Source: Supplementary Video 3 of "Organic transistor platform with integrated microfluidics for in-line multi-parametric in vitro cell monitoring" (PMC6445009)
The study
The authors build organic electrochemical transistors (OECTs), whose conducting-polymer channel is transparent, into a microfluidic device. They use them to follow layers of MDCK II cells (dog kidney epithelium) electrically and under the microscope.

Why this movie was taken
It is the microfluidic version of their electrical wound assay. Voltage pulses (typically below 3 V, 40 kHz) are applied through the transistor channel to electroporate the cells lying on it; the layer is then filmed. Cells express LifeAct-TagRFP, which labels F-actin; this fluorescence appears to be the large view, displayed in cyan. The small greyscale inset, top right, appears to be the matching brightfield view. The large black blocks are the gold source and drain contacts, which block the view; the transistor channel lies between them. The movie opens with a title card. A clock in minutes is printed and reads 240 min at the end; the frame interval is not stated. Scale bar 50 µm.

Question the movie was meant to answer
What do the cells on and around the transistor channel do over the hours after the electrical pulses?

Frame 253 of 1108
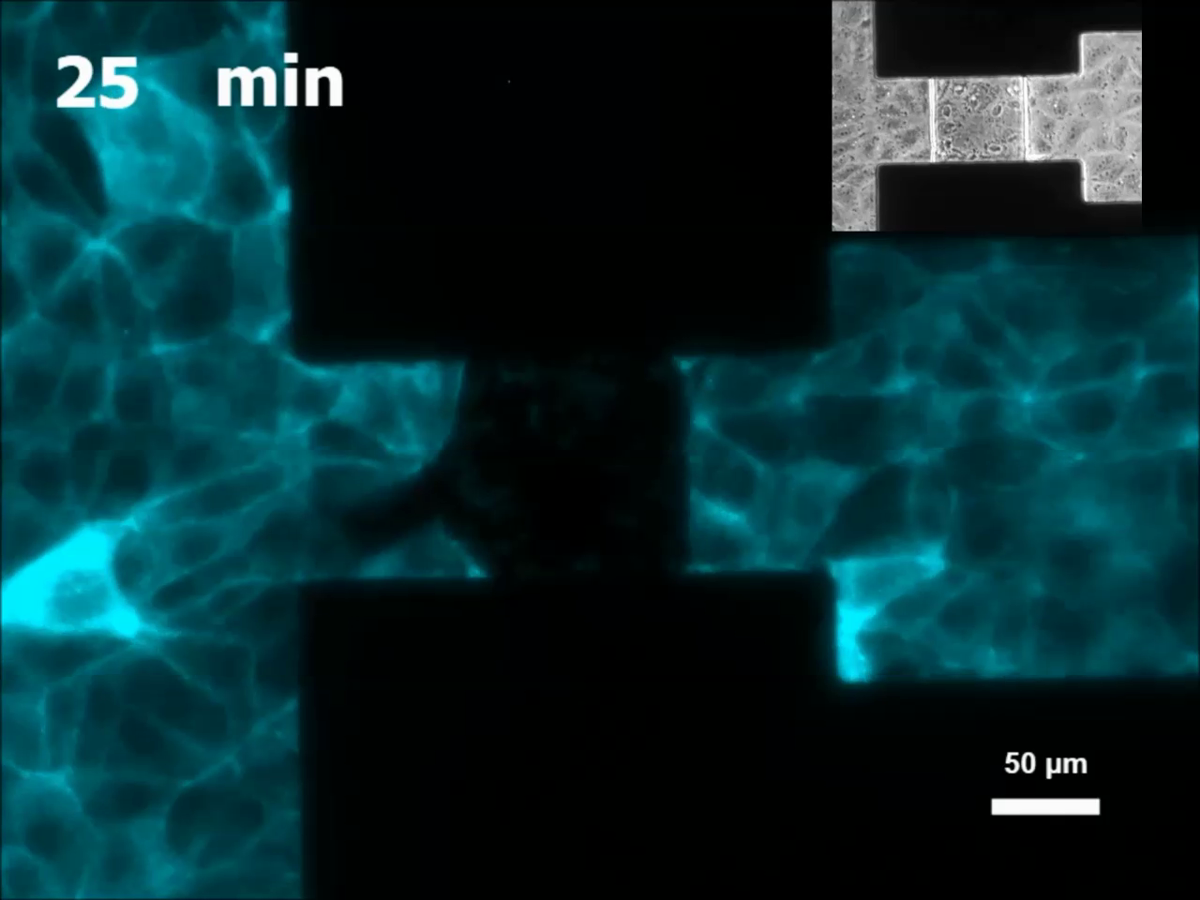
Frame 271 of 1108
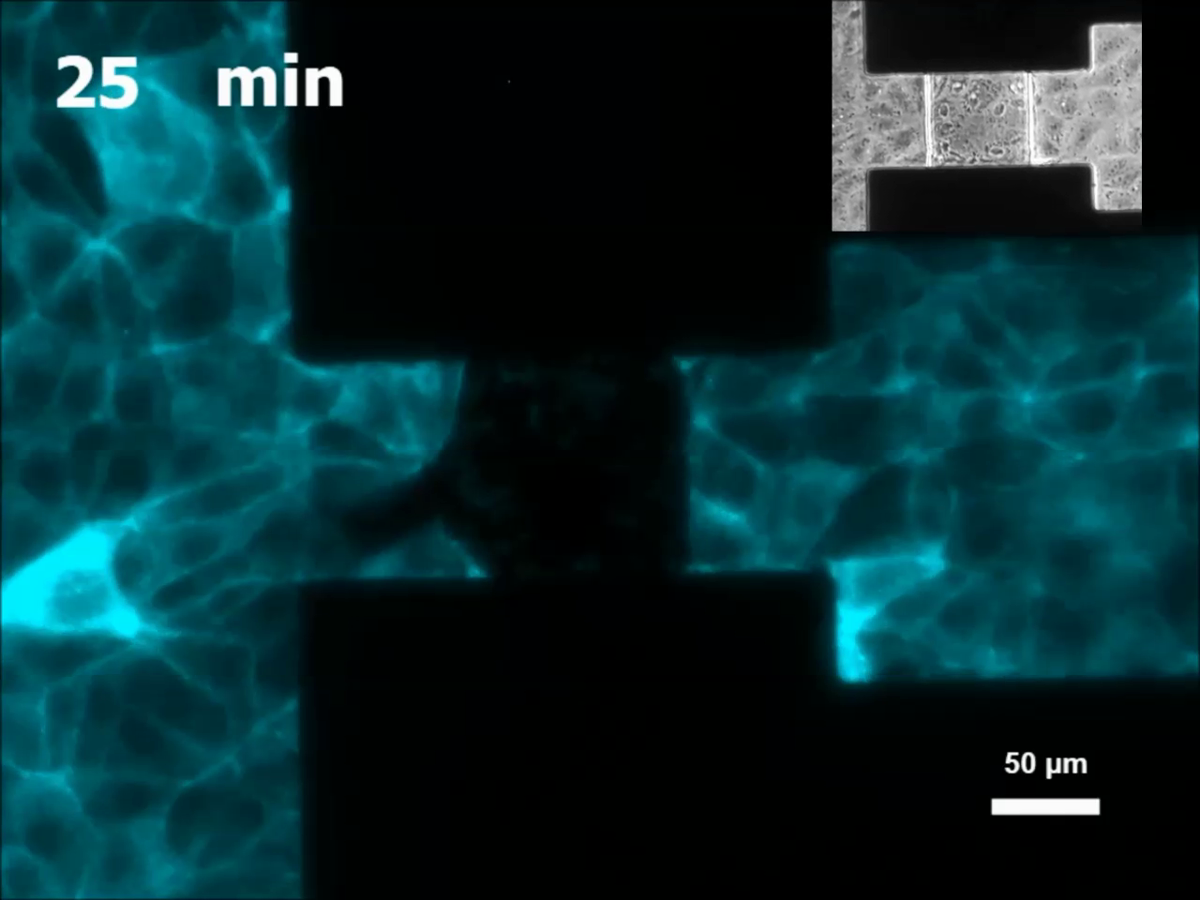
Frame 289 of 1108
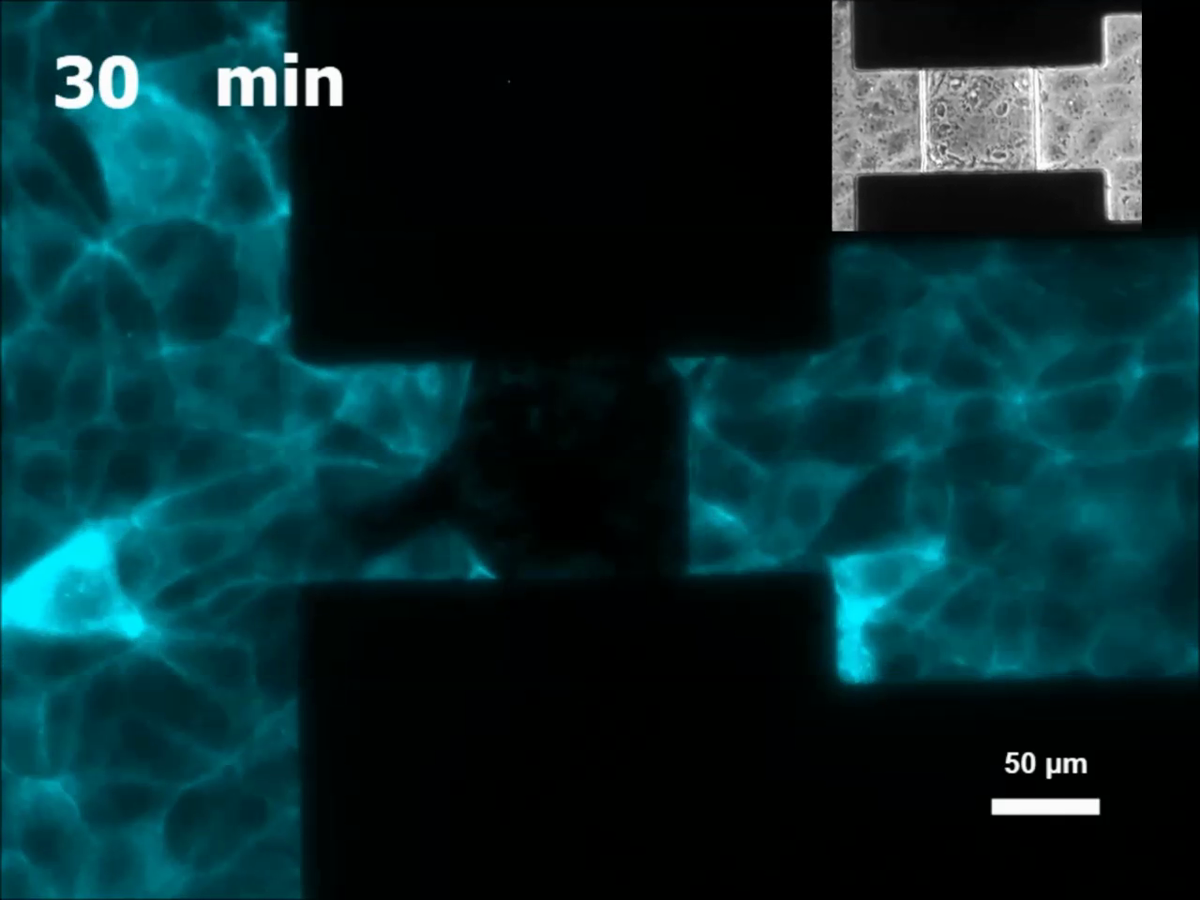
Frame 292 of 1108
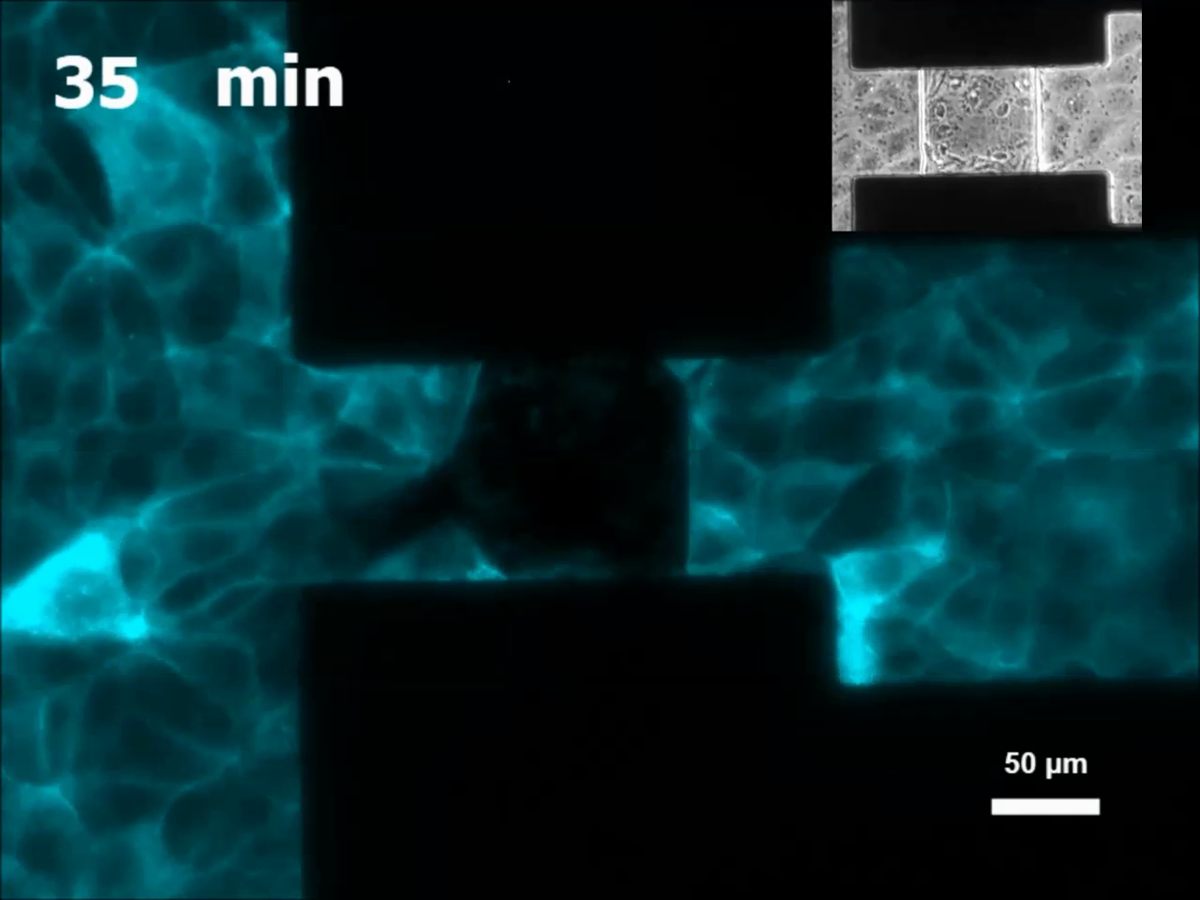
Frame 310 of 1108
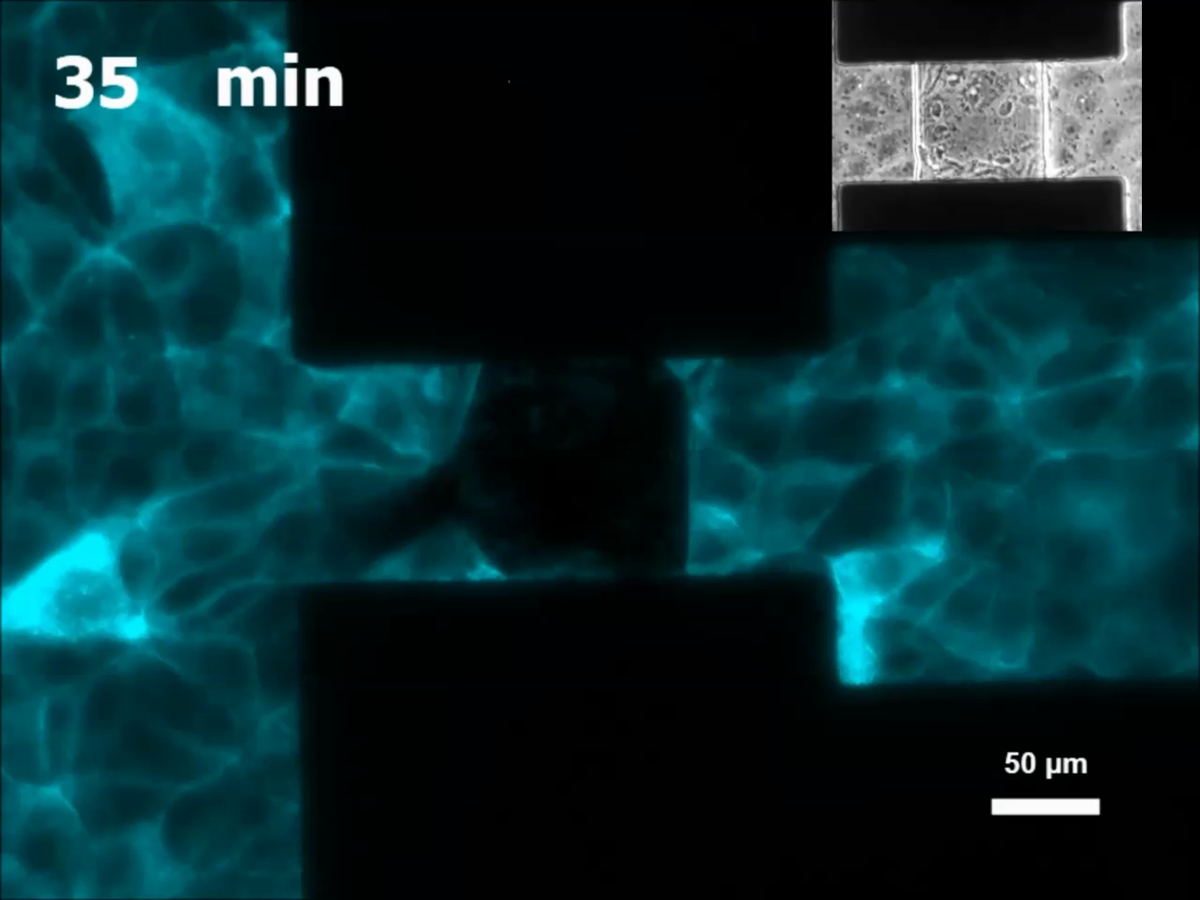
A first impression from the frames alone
The killed layer crumples as one connected sheet and remains as a heap while survivors take its place. Frames: wrinkles appear at the lower contact by 25 min and are clear folds by 30 min. One continuous ridge then moves inward with the LifeAct-TagRFP front, taking compact bodies into it, and a heap is still there at 240 min. The living front advances at about 0.7 µm/min over ground that still looks occupied. Established: epithelia often extrude or shed dead cells one at a time. Inference: junctions or matrix between the corpses outlast death, and survivors crawl beneath the layer and peel it off the substrate. That would be wound closure by undermining a corpse sheet rather than by filling empty space.

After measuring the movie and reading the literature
Dead cell layer crumples as wound closes
In one filmed wound, kidney cells killed by electrical pulses stayed in place and were gathered by the advancing living cells into a continuous fold and then a lasting heap; whether the living cells crept beneath them or pushed them is not settled.

Untested first: this movie has no depth information and no death, junction or matrix label, so it cannot show whether survivors are under or over the corpses, nor what holds the corpses together. The test that could be run, which of ridge and living edge leads, came out mostly within optical blur.

What is seen, in one wound: the pulses abolish LifeAct on the channel but leave the cells lying there. By about 30 min this dead carpet wrinkles at the lower contact; by about 60 min there is one continuous ridge along the lower and left sides; by about 140 min it is a heap, still present at 240 min. The inset's zoom is an edit and was registered out.

The living front advances at about 0.6 um/min at mid-channel. The darkest fold lies behind it in 42 of 47 column-times by the stricter contour, but the median gap is 4 um and only 8 of 47 exceed the blur of the fluorescence view. I therefore do not claim that the living edge generally runs ahead of the ridge.

Small patches of the dead layer give a split answer. On the left, 4 of 7 independent patches have not moved when living-level LifeAct reaches them, as expected if cells slip past them. In the centre and right only 1 of 7 is unmoved; the others shift, mostly inward on the right, typically starting about 8 um ahead of the front. Far ahead the layer is mostly static: 141 of 161 overlapping patches move 2 um or less while dark. Undermining on one side with pushing or folding on the other fits best. The first reader's reading, undermining throughout, is not supported as a general account, and one continuous ridge is only indirect evidence for a connected sheet.

In Video 2 corpses are also retained while the front passes, but they end scattered, so the heap is 1 of 2 wounds. Video 5 starts mostly bare and decides nothing.

The source paper reports the essentials: dead cells remain, and a dense front incorporates the debris, with arrows on this ridge and heap in Figure 4d. Figure 5 and the supplement do not show the wound. Migration underneath a layer of dead cells was stated for electrically wounded retinal pigment epithelium (PMC4456427). What is left is a time course and a side-dependent pattern in one MDCK wound: modest. Confocal sections with a death dye and E-cadherin would settle it.

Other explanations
1. Bulldozing or pushing of the dead layer by the front: about 0.35 as main mode. For: centre/right patches move before living-level signal arrives; 17 of 29 onsets lie beyond blur ahead of the front. Against: left patches, and far interior mostly static (141 of 161 while dark). I rejected this too strongly at first.
2. Mixed undermining on the left and pushing on the right: fits all counts best, see best explanation.
3. Survivors crawl over corpses: about 0.1. Overlap in projection cannot exclude it on the left; against it, the ground behind the lower ridge looks clean.
4. Ridge is only the living edge or its phase halo: about 0.1. The bright lip coincides with the front, and the median fold gap (4 um) is within blur; against it, separate dark folds and corpse bodies enter the heap.
5. Passive buckling or retraction of the dead layer: contributory. Wrinkles slightly precede visible LifeAct at the lower contact, although cells over gold are hidden.

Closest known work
PMC4456427 (opened) is nearest: after electrical wounding of hiPSC-RPE, edge cells 'migrated underneath the layer of dead cells in a radial pattern'. Same: undermining of a retained dead layer. Differs: cell type, days rather than hours, no folding in the passages read. PMC6315451 (opened): endothelial wounds with dead nuclei and Cx43-positive debris left on the electrode; cites Keese 2004 for corpses that do not detach. No folding in passages read. PMC3857248 (opened): HUVEC close a thermal wound with debris left in place. PMC6445009 (source, opened): debris incorporated into the healing front. Left as new: the time course of the fold, and side-dependent motion of the corpses in one MDCK wound. Keese 2004 and Lee 2010 (stamp wound, debris clearance) were not read and may narrow this.

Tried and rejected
Measurements against the reading: (a) fold-front gap shrinks from 20 to 8 px with the stricter front, 5 of 47 negative, 39 of 47 not beyond 16 px of blur; the last two at column 605 are -32 px, a different fold or a tracking jump; (b) centre/right patches move ahead of the front; (c) of the three bodies first tracked only one (cluster) stayed while LifeAct rose to 69; the ring moved once LifeAct reached ~19, below living level, and the centre texture from ~10; (d) Video 2 forms no heap. My first claim that the living edge clearly leads by 10-21 um came from one sensitive contour and mainly one column, and is withdrawn. Weak points: patch tracker may follow the bright lip; correlation filter leaves few patches; y drift is approximate (the two gold edges differ by ~2 px); fixed intensity thresholds on a display-scaled, compressed movie; brightfield contrast rises and saturates. Zoom, update timing and inset drift were checked. Searches for peeling dead sheets found no match; Keese 2004 not retrieved.

